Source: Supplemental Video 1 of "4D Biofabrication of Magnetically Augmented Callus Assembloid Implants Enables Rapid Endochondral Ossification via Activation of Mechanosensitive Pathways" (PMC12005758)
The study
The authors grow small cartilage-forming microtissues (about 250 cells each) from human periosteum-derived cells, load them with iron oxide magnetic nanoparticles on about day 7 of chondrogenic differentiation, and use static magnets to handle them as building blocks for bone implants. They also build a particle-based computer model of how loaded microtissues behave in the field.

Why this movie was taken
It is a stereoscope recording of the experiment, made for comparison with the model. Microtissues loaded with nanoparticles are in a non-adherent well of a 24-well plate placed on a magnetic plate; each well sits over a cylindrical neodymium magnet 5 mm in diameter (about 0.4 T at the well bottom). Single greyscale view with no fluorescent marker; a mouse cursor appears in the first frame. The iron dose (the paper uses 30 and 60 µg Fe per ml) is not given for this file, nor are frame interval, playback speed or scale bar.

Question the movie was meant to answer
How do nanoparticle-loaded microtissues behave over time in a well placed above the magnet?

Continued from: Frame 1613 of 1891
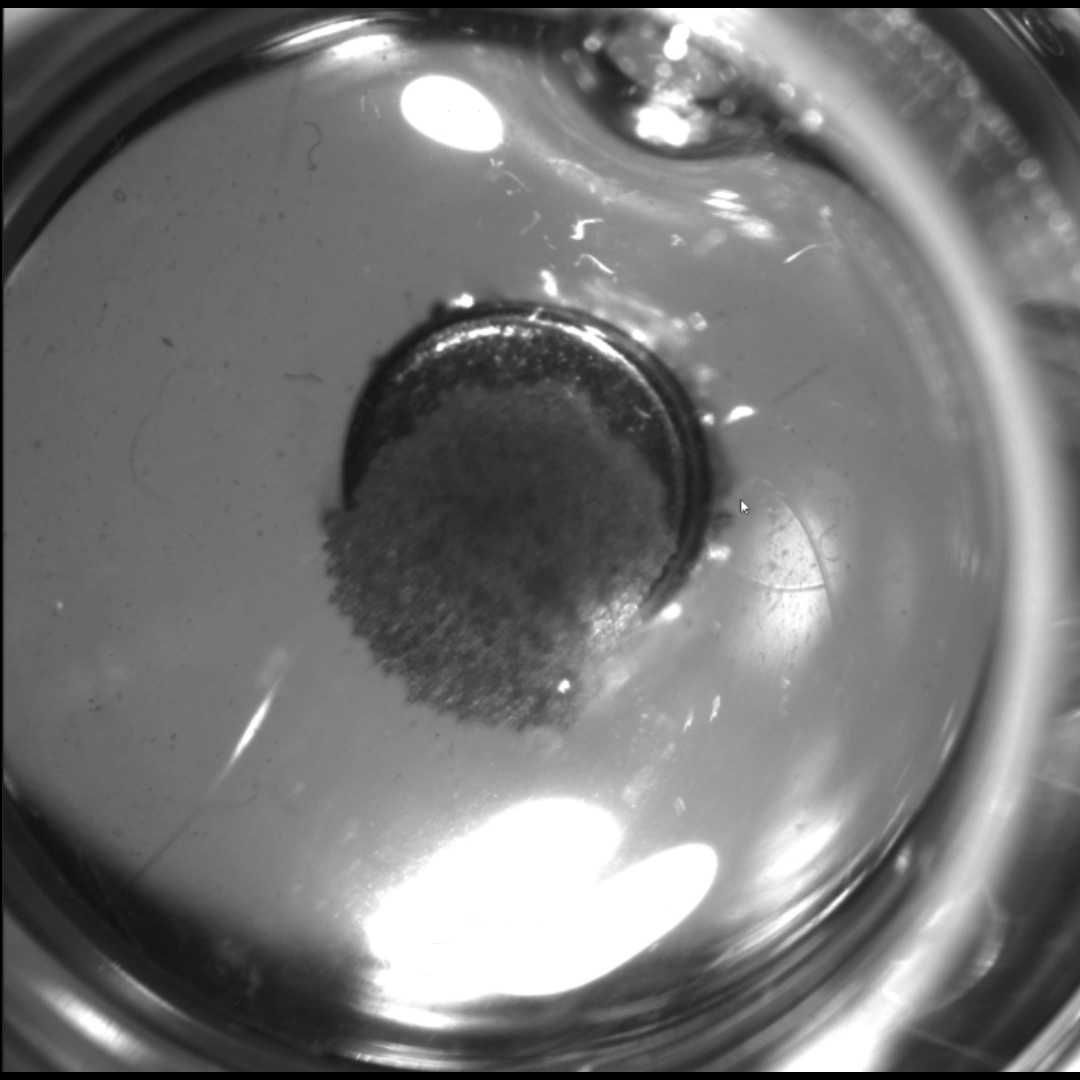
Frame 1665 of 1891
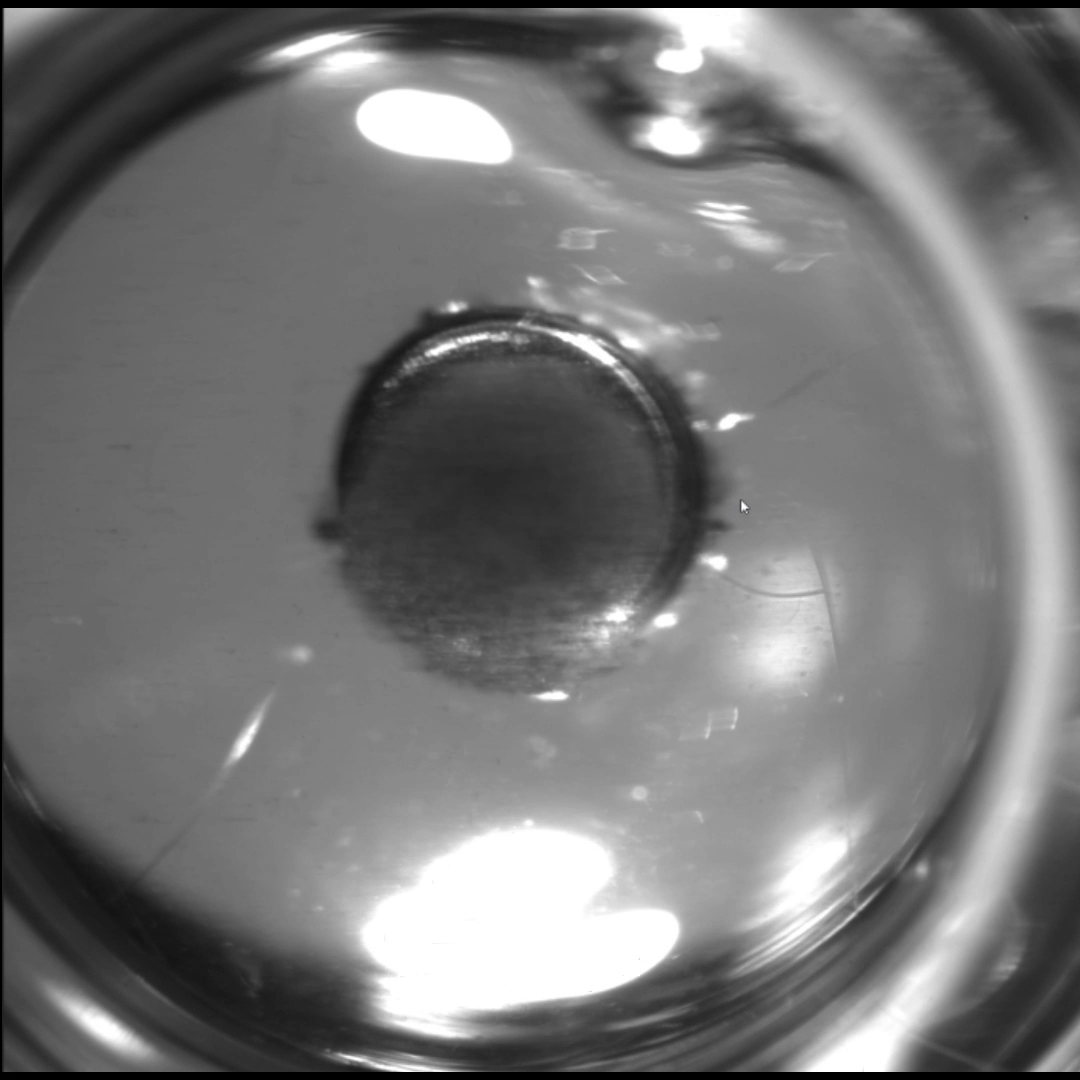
The magnet is now drawing the microtissue sheet back over its face. After the handling shift, the marks on the well floor stay still from about frame 1622 to 1656, yet the overhanging edge retreats by about 0.35–0.4 mm and the uncovered crescent of magnet narrows. The tissues therefore creep over the floor, probably because the off-centre field pulls their iron inward. Floor friction, contact between beads and drag slow this movement, which eases as the sheet nears the centre. The sheet's middle and both edges advance by nearly the same distance, which fits packed beads sliding collectively; early adhesion could help but is not needed.

By frame 1665 the plate is being moved sideways: sheet and floor marks smear while the magnet's rim stays sharp, so lost bead texture is not fusion. The sharp knobs at the rim stay with the magnet as the sheet slides past them, so they are not tissue.

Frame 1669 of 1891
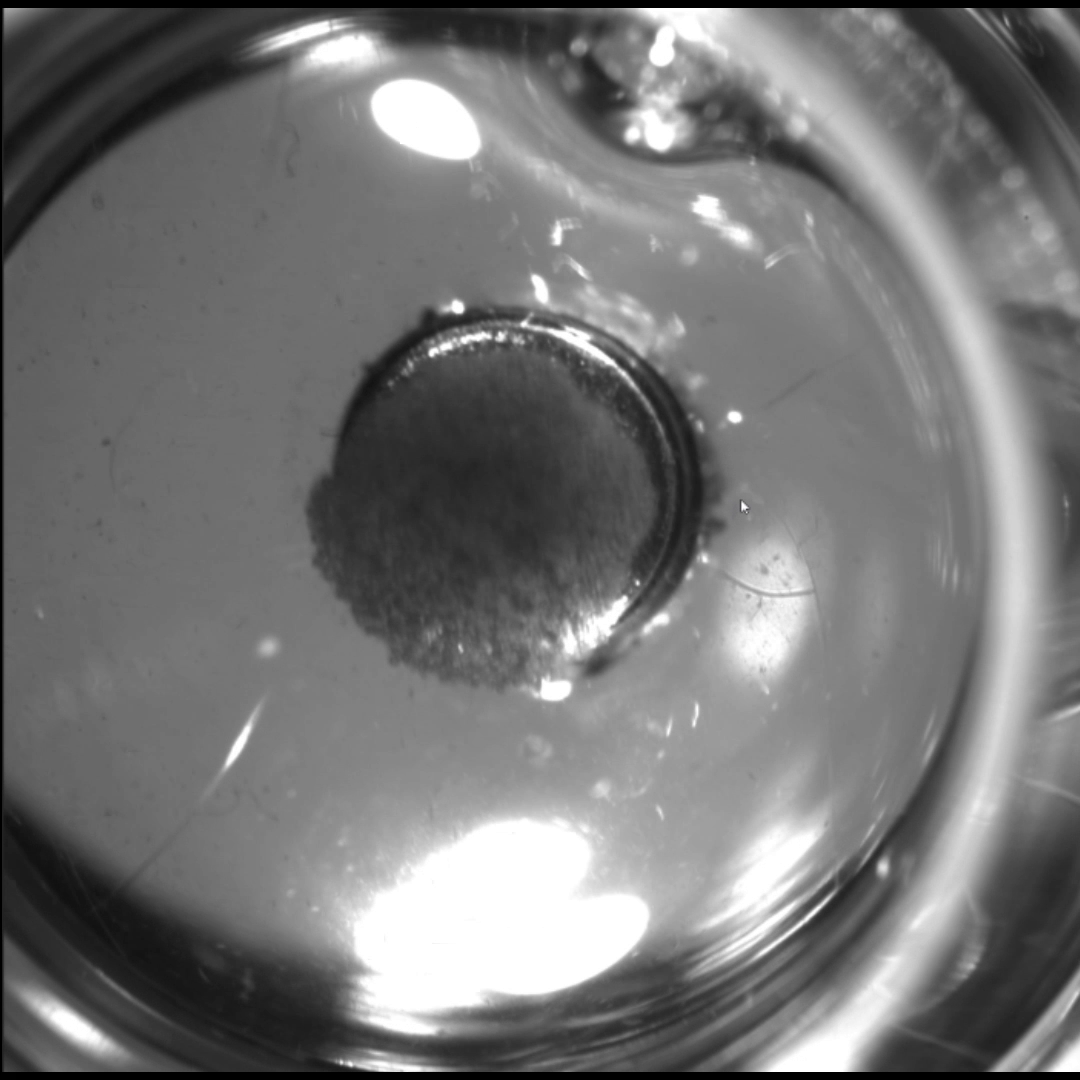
The microtissue sheet is carried off-centre again, riding with the well floor faster than the magnet can pull it back. Over these four frames, floor marks and the sheet shift the same way, the sheet by very roughly 0.4–0.5 mm, while the magnet's rim stays put. Closely packed beads now overhang the rim on the leading side, and a speckled crescent of the magnet's face is uncovered on the trailing side. The earlier inward creep covered a similar distance over about 35 frames, so on this timescale floor friction and bead contact, under the magnet's downward pull, probably grip the sheet before the sideways force can recentre it.

The plate is still moving at this frame: the grains are drawn into short streaks in a new direction, across the smear of frame 1665. That change of direction confirms motion blur rather than fusion, and the margin still breaks into single-bead knobs. No beads visibly trail behind, so the sheet moves coherently; early adhesion could contribute but cannot be separated from magnetic packing. The scattered floor specks are probably debris or marks rather than escaped tissues.

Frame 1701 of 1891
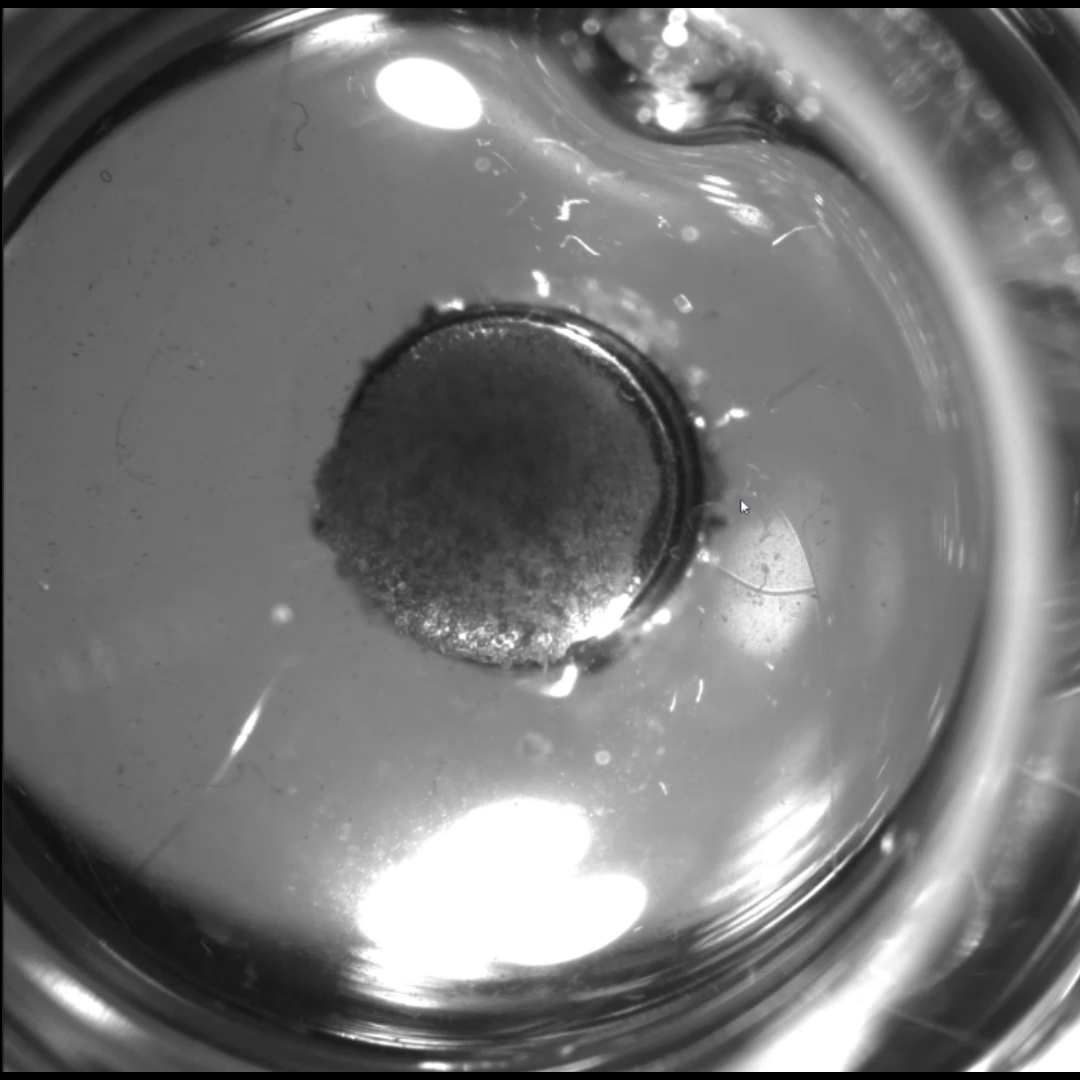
The microtissue sheet is brought back over the magnet, mostly carried by the well floor rather than pulled across it. Floor marks and the sheet move the same way, roughly 0.3 and 0.35–0.4 mm, mainly by about frame 1685, and then almost stop. The magnet's rim barely moves. The sheet gains at most about half a bead width on the floor marks, so a little inward magnetic creep is possible, but handling does most of the work; friction under the downward pull probably still dominates over these few frames.

The beads now cover more of the magnet's face: the speckled crescent has narrowed, though a thin strip stays bare on one side, and the overhang is slight. No tissues are visibly left behind. The lit margin shows glints between separate grains, probably because it lies over shiny metal again. This supports a packed layer of distinct tissues, not a fused one. Early adhesion could still help the sheet move as one body, but handling has not tested it separately from magnetic packing.

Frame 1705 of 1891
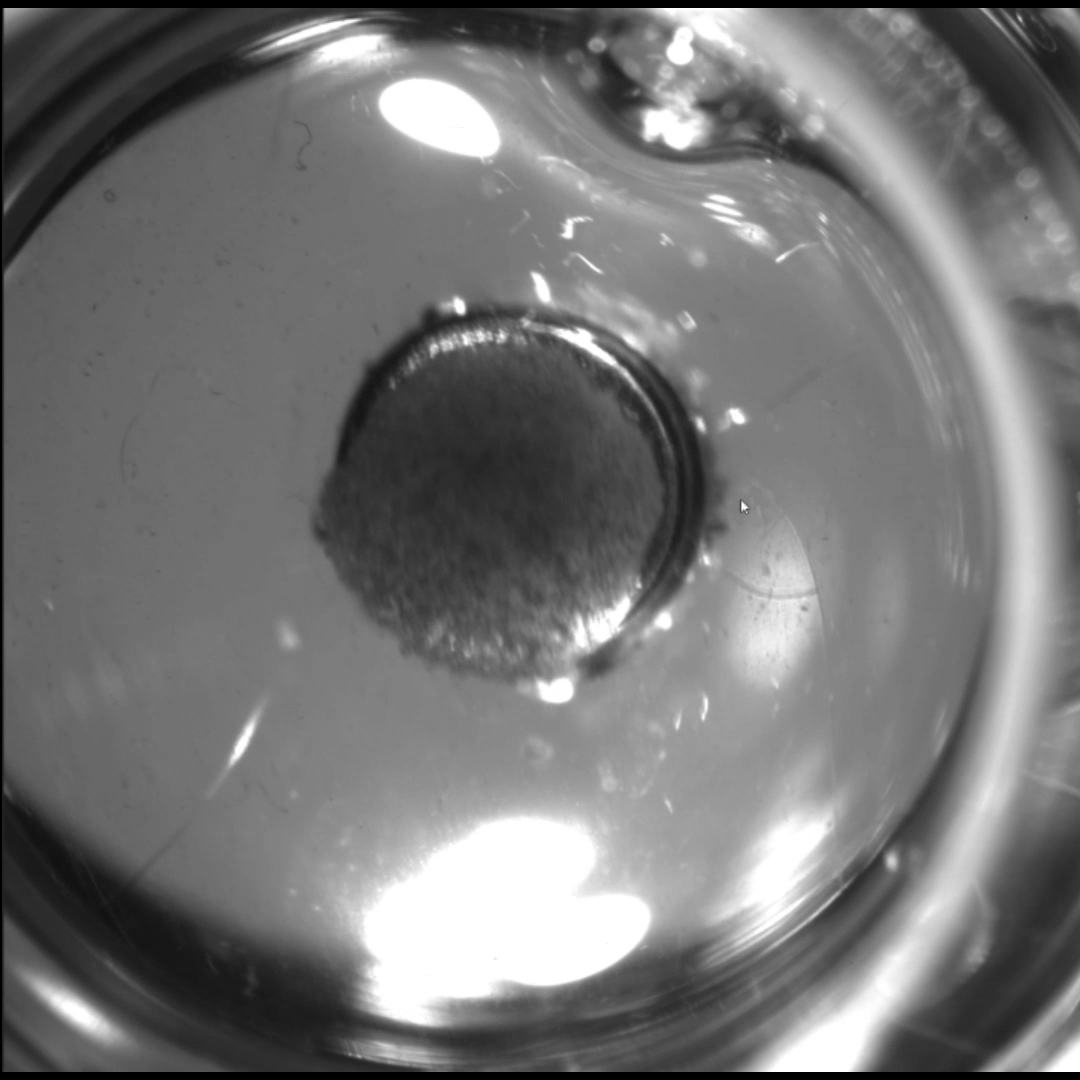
The packed microtissues are again carried with the well floor, this time in a new direction, toward the lit side of the magnet. Small marks on the floor and the sheet both shift by very roughly 0.3 mm, while the magnet's rim barely moves. The beads now overhang the rim at the lit edge, and a bright crescent of the magnet's face is bared on the opposite side. Much of the shift happens within about two frames, too fast for the slow magnetic creep seen earlier, so handling is driving it. The field's downward pull probably presses the beads onto the floor firmly enough for friction to drag them along.

No gap opens and no trail of beads appears, so the sheet again moves as one body. Its grains are drawn into parallel streaks by motion blur, so packing and fusion cannot be judged here. The knobs on the rim stay with the magnet, supporting the view that they are not tissue.

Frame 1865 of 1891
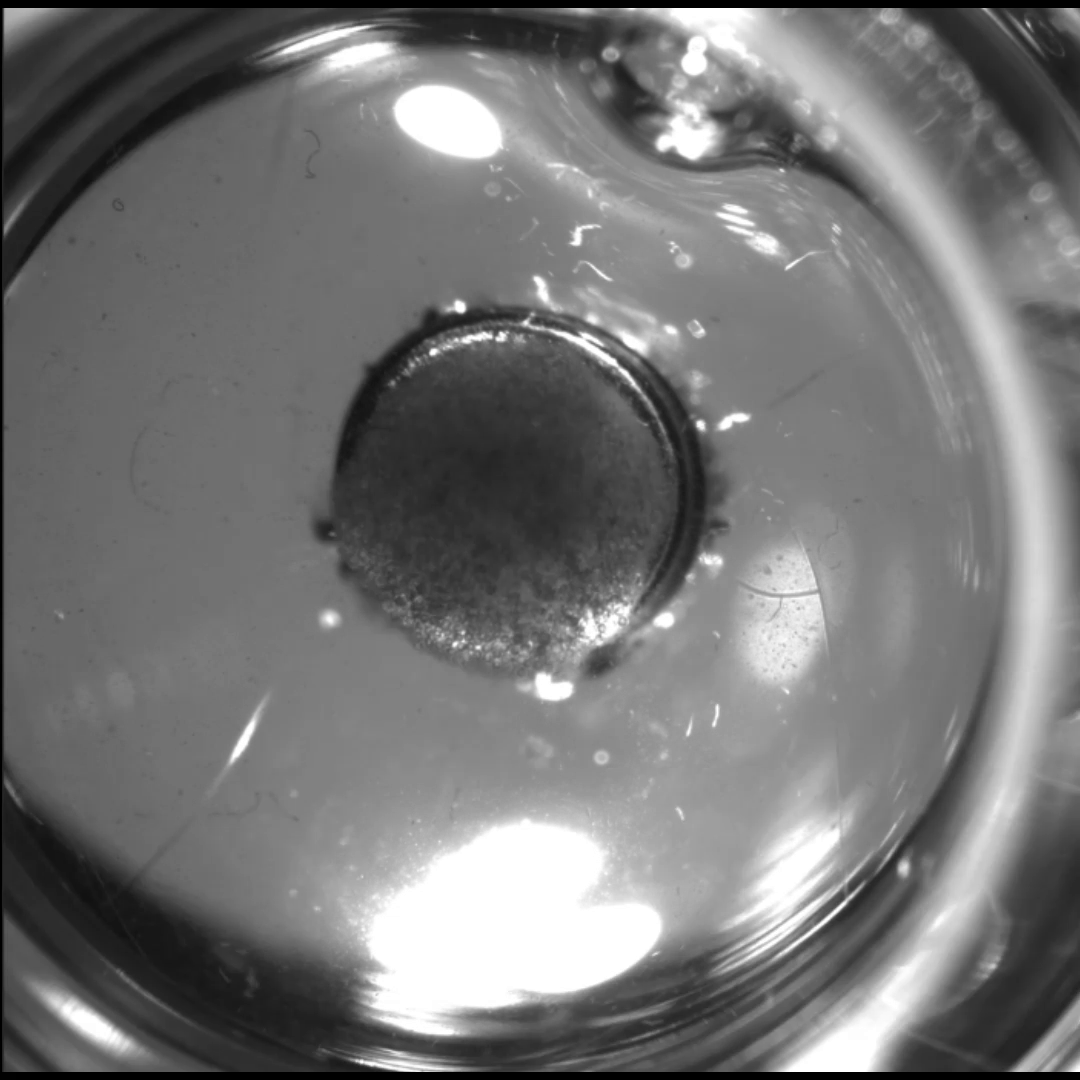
The microtissue sheet ends near the centre of its magnetic trap and is still being drawn inward, very slowly. Handling finishes first: from frame 1705 to about 1717, floor marks and sheet move together by very roughly 0.15–0.2 mm. After that the floor marks stay still, apart from a nudge of a few hundredths of a millimetre near frame 1790. The sheet nevertheless slides over them toward the magnet's bared side, by about 0.1 mm up to frame 1865, fastest at first and then slowing. Its middle and edges shift together, so the packed tissues creep as one body.

This is the same kind of inward creep as around frames 1622–1656, but more than ten times slower per frame. Because the sheet now sits closer to the centre, the sideways pull should be weaker, and floor friction, bead contact and drag probably set the slow pace. Its outline stays nearly round, only a narrow crescent of the magnet's face remains uncovered, and no tissues visibly leave.

Fine separate grains reappear once the streaking ends, so the earlier smear was motion blur. The sheet neither shrinks nor smooths, so it still looks magnetically packed, without visible fusion; early adhesion between touching cells remains possible but unresolved at this scale.

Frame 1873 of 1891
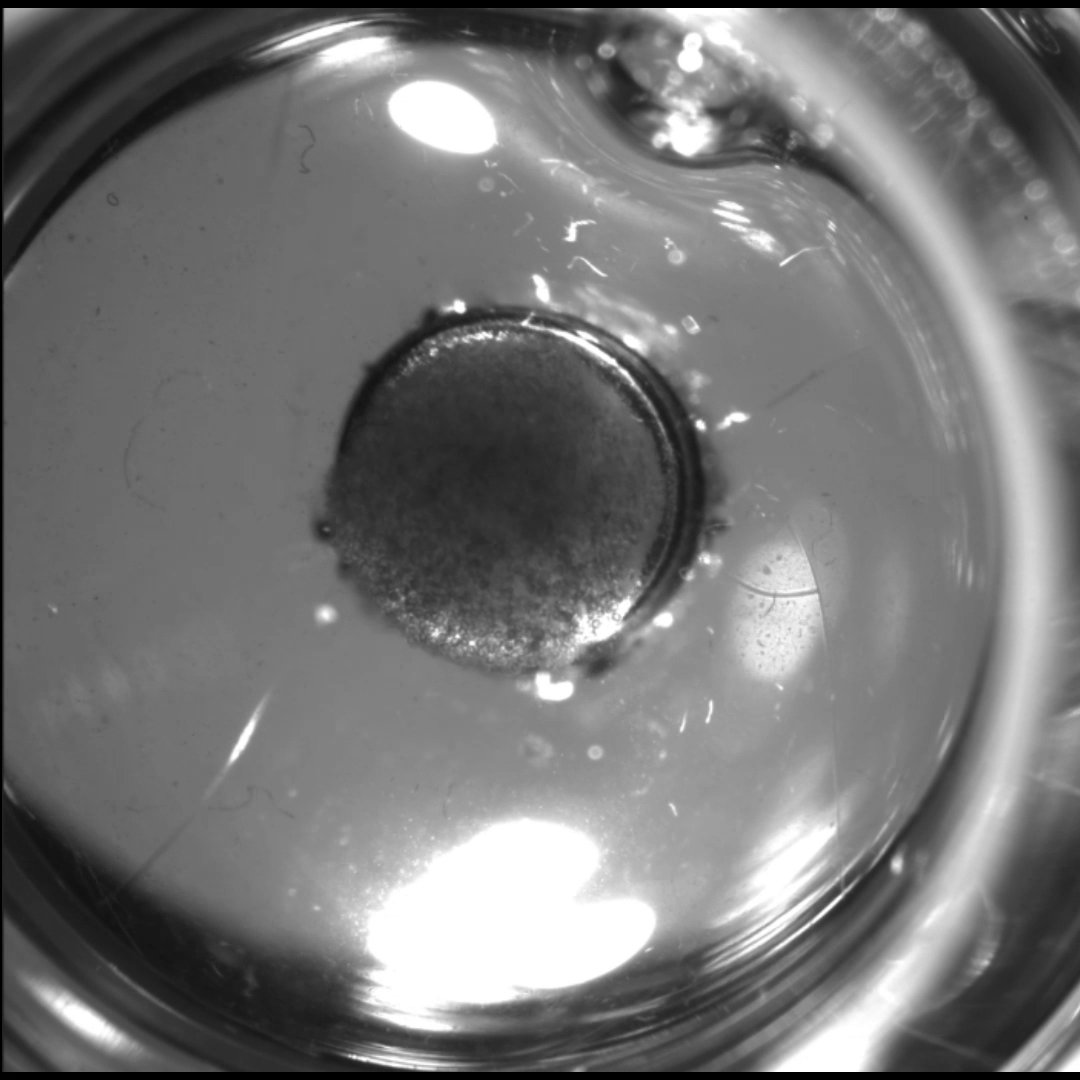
The microtissue sheet is nudged off-centre again by handling, carried by the well floor rather than pulled across it by the magnet. Floor marks and the sheet's edges move together by very roughly 0.1 mm, mostly within the first three frames, while the magnet's rim stays put. The beads now slightly overhang the rim on the leading side, and the bare crescent opposite widens a little. No slip between sheet and floor is measurable, as expected if the downward pull on the iron-loaded beads gives enough friction to hold them against the weak sideways pull back to centre.

The sheet keeps its rounded outline and fine grains, and no beads trail behind. This small, brief load cannot tell magnetic packing from early cell adhesion, and there is still no visible fusion. The knob on the leading side stays with the rim as the sheet's edge reaches it, again suggesting it is not tissue.

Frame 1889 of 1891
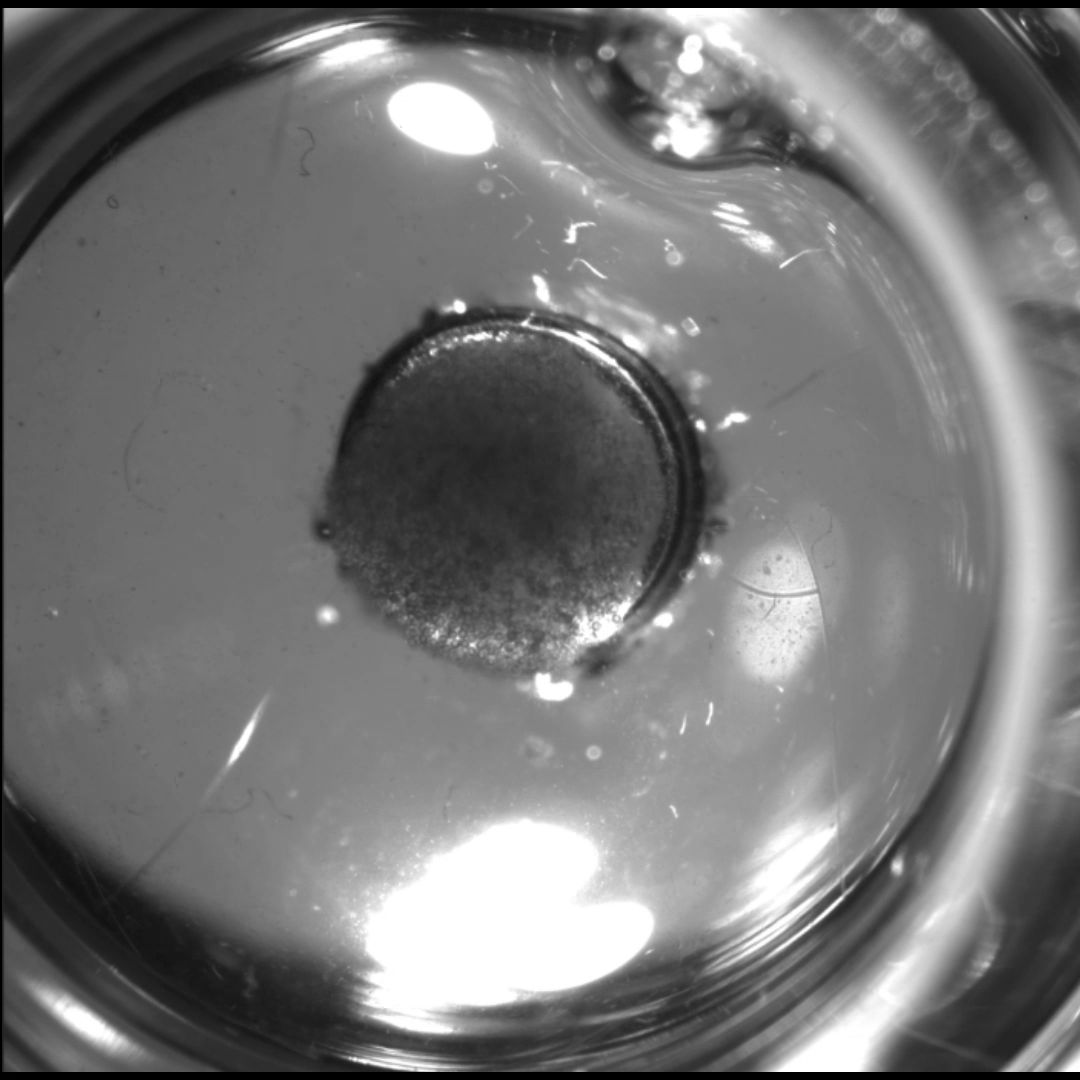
The microtissue sheet rests over the magnet with almost no movement. Its overhang and the narrow bare crescent on the opposite side stay nearly the same. Floor marks and sheet shift together by only about 0.03 mm, a small nudge of the plate, with no measurable slip between them. During the recentring at frames 1622–1656, the sheet crept about 0.35–0.4 mm in about 35 frames. At that rate it would have moved roughly 0.15–0.2 mm here, which should have been visible. The slower creep seen up to frame 1865 would add only about 0.01 mm, too little to detect, so the sheet may be held by floor friction and bead contact or still be sliding imperceptibly toward the centre.

No tissues arrive or leave, and fine separate grains persist along the lit margin. The movie therefore ends with a gathered, packed layer of iron-loaded tissues held by the field, without visible fusion. Early adhesion between touching tissues remains untested, because the magnet was never seen to be removed to show whether the sheet holds together by itself.

